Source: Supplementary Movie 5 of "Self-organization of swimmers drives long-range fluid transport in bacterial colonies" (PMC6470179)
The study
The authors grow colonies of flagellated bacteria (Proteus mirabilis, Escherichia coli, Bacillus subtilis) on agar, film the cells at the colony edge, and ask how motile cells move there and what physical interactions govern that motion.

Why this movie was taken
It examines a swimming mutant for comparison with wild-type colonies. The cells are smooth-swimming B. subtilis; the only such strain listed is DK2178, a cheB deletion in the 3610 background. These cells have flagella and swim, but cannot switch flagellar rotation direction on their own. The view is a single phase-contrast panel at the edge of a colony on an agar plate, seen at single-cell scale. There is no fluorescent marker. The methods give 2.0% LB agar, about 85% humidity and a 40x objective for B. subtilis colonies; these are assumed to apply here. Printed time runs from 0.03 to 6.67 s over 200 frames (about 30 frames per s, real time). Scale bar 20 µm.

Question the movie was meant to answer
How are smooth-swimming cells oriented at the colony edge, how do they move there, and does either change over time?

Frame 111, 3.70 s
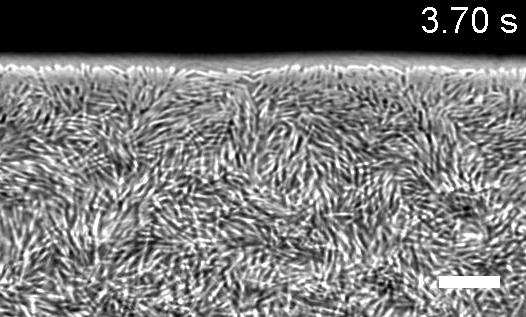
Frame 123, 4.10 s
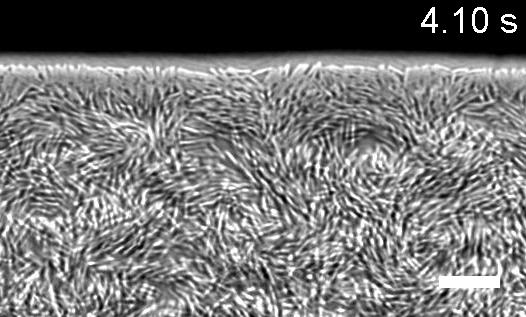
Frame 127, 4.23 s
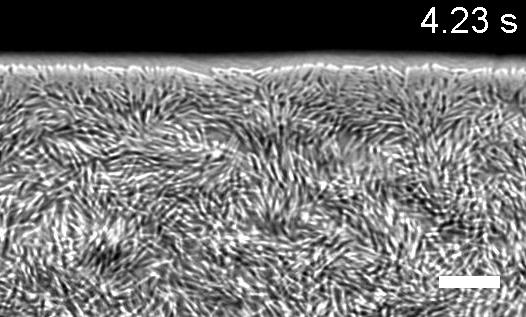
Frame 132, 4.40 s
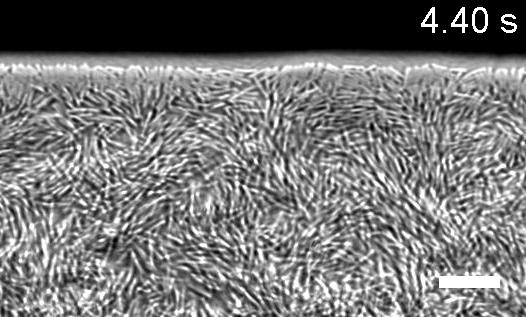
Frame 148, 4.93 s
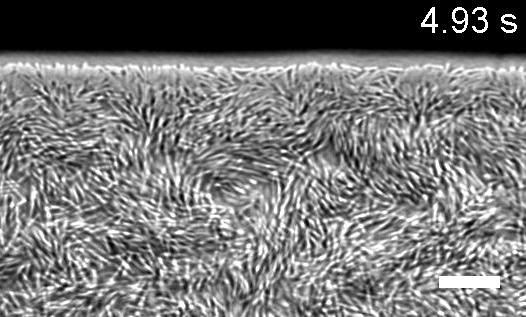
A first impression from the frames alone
A seam where rods converge keeps returning to one place although its cells are replaced. Steep rods pinch together below the left-hand upright edge group, with oblique or arching rods on both sides. By eye, a seam of this kind reappears within roughly 10 µm of the same lateral position near 3.6-3.7, 4.1-4.9, 5.9, 6.27 and 6.5 s, while surrounding domains change within tenths of a second. The notes treat these as separate passing columns and convergences. The jammed edge group may act as an anchoring site that forces a distortion or orientation defect (possibly -1/2) below it, so the interior flow would carry a memory of the edge. Position is judged from spaced frames and defect charge was not measured.

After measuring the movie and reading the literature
Stuck rim cells and a lasting wedge beneath
In one film of a bacterial colony whose cells cannot switch their flagellar motors, four wedges of cells pointing at the edge lasted 1.8 to 3.4 seconds beneath slow-moving rim cells, although the picture of individual cells inside them changed within about 0.1 second.

Cause is untested here: no rim patch was stopped or released, and there is one film of this mutant. What follows is what was seen, then what is inferred.

Bacteria that cannot switch flagellar rotation jam at the colony border. The first reader saw rods repeatedly pinching together beneath one upright group. The seam is real, but it does not come and go. Orientation kymographs show a perpendicular wedge 48 µm from the left that appears at about 3.9 s and stays to the end. At 10-20 µm depth it lasts 2.97 s; block-shifted data never exceeded 2.1 s. It fades by about 25 µm. It is one of four such episodes along this edge.

The wedge's upper 12 µm is itself nearly jammed, at 3-5 µm/s, so 'its cells are replaced' is wrong there. Deeper, in 4 of 4 episodes, cell texture at 13-19 µm is lost in 0.03-0.13 s. Persistence at 13 µm is 0.79-0.91, but by 19 µm it ranges from 0.85 to 0.36. The pattern outlives its cell arrangement clearly at 13 µm, less surely below.

Does the rim hold it? The rim is more frozen than the median site in 4 of 4 episodes, and rim freezing weakly predicts persistence inside (rho 0.30, 70 windows). Shallow perpendicular order leads deep order over 0.5-1.5 s. Against this, the rim clearly froze before the deep layer turned in only 1 of 3 episodes with a visible start, shallow perpendicular order alone predicts nothing, and the raw correlation peaks at zero lag. Coupling with depth is ordinary, so no special force is needed. I put anchoring at 0.6.

The proposed -1/2 defect is not beneath the seam; it dwells 8-16 µm to the right, four times the mean rate. A flank excess appears in 3 of 4 episodes.

Wild-type B. subtilis shows one wedge of this form, gone in about 1 s, and no long episode. With one film of each strain, genotype cannot be separated from density, wetness or age.

The paper reports jammed clusters and disordered edge orientation, but plots only mean tangential speed. Resident negative defects in a wall layer about 25 µm deep are known in microtubule nematics. What remains is a bacterial case at a free edge. The test is to stop or release rim patches with light at many edges of both strains, with sparse fluorescent cells.

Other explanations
A. The wedge is just the jammed clump (0.2 as whole account). For: the top 12 µm is nearly jammed. Against: in 4 of 4 episodes texture at 13-19 µm is lost in 0.03-0.13 s while persistence at 13 µm is 0.79-0.91; at 19 µm it is only 0.36-0.85, so in two episodes (97, 134 µm) little survives there. Lost texture may partly be jostling or vertical exchange.
B. Common cause or interior-first: converging flow makes both jam and wedge (0.15). For: zero-lag peak and the 97 µm episode. Against: mean seam flow is about 1 µm/s, mostly sideways, no steady jet; shallow-first asymmetry.
C. Chance recurrence picked by eye (0.03). Against: 2.97 s against a null maximum of 2.1 s over all sites.
D. Imaging artefact (0.02). Against: absent in frames 1-110, border followed, no repeats.
E. A -1/2 defect fixed directly below the clump: not found for the reported seam; the 134 µm episode has a rate near its axis of 0.29-0.33 against a mean of 0.23, no clear excess.

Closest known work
Nearest: PMC9637202 (opened, passages): confined microtubule active nematic; negative defects collect at the wall, some long-lived, kymographs correlated at the wall and structureless about 25 µm inside. Same: finite wall layer with resident negative defects. Different: filaments, rigid walls with tangential anchoring and slip, minutes. Left as new: swimming bacteria at a free edge, perpendicular wedges above slow rim cells, lasting seconds.
PMC6470179 (source, opened): same movie; jammed clusters, no interior orientation or defects.
PMC11135144 (opened, passages): defects in multilayered swarms, lifetimes about 1 s; no jammed rim in the passages read.
PMC7326100 (opened, passages): E. coli without motor switching still escapes jams by reversing about every 2.5 s; cautions against 'non-switching cells stay stuck'.
PMC6180060 (abstract only): growing E. coli nematic, tangential at the boundary.
PMC9929493 (abstract only): an activity jump traps defects (theory).
Eight searches found no report of this in swimming bacteria.

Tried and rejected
- Repeated return: rejected; one continuous structure.
- Defect below the clump: not found. Flank defect as a general rule: fails in 1 of 4; +1/2 defects are also raised on flanks at 116 µm (0.44, 0.48 v mean 0.30).
- Rim-freezes-first as a general rule: clear in only 1 of 3.
- Special edge coupling: not found.
- Full cell replacement: rejected above about 12 µm.
- Edge detections in checks failed, replaced in a check. In a check the time stamp spoiled the main-movie edge beyond 135 µm; only its wild-type values and the 3.37 s maximum (repeated) are used.
- Shift-tolerant matching had an orientation-unmatched null, so its plateau is not read as retained cells.
- PIV deeper than about 20 µm has low peak correlation (0.43-0.45) and is unreliable.

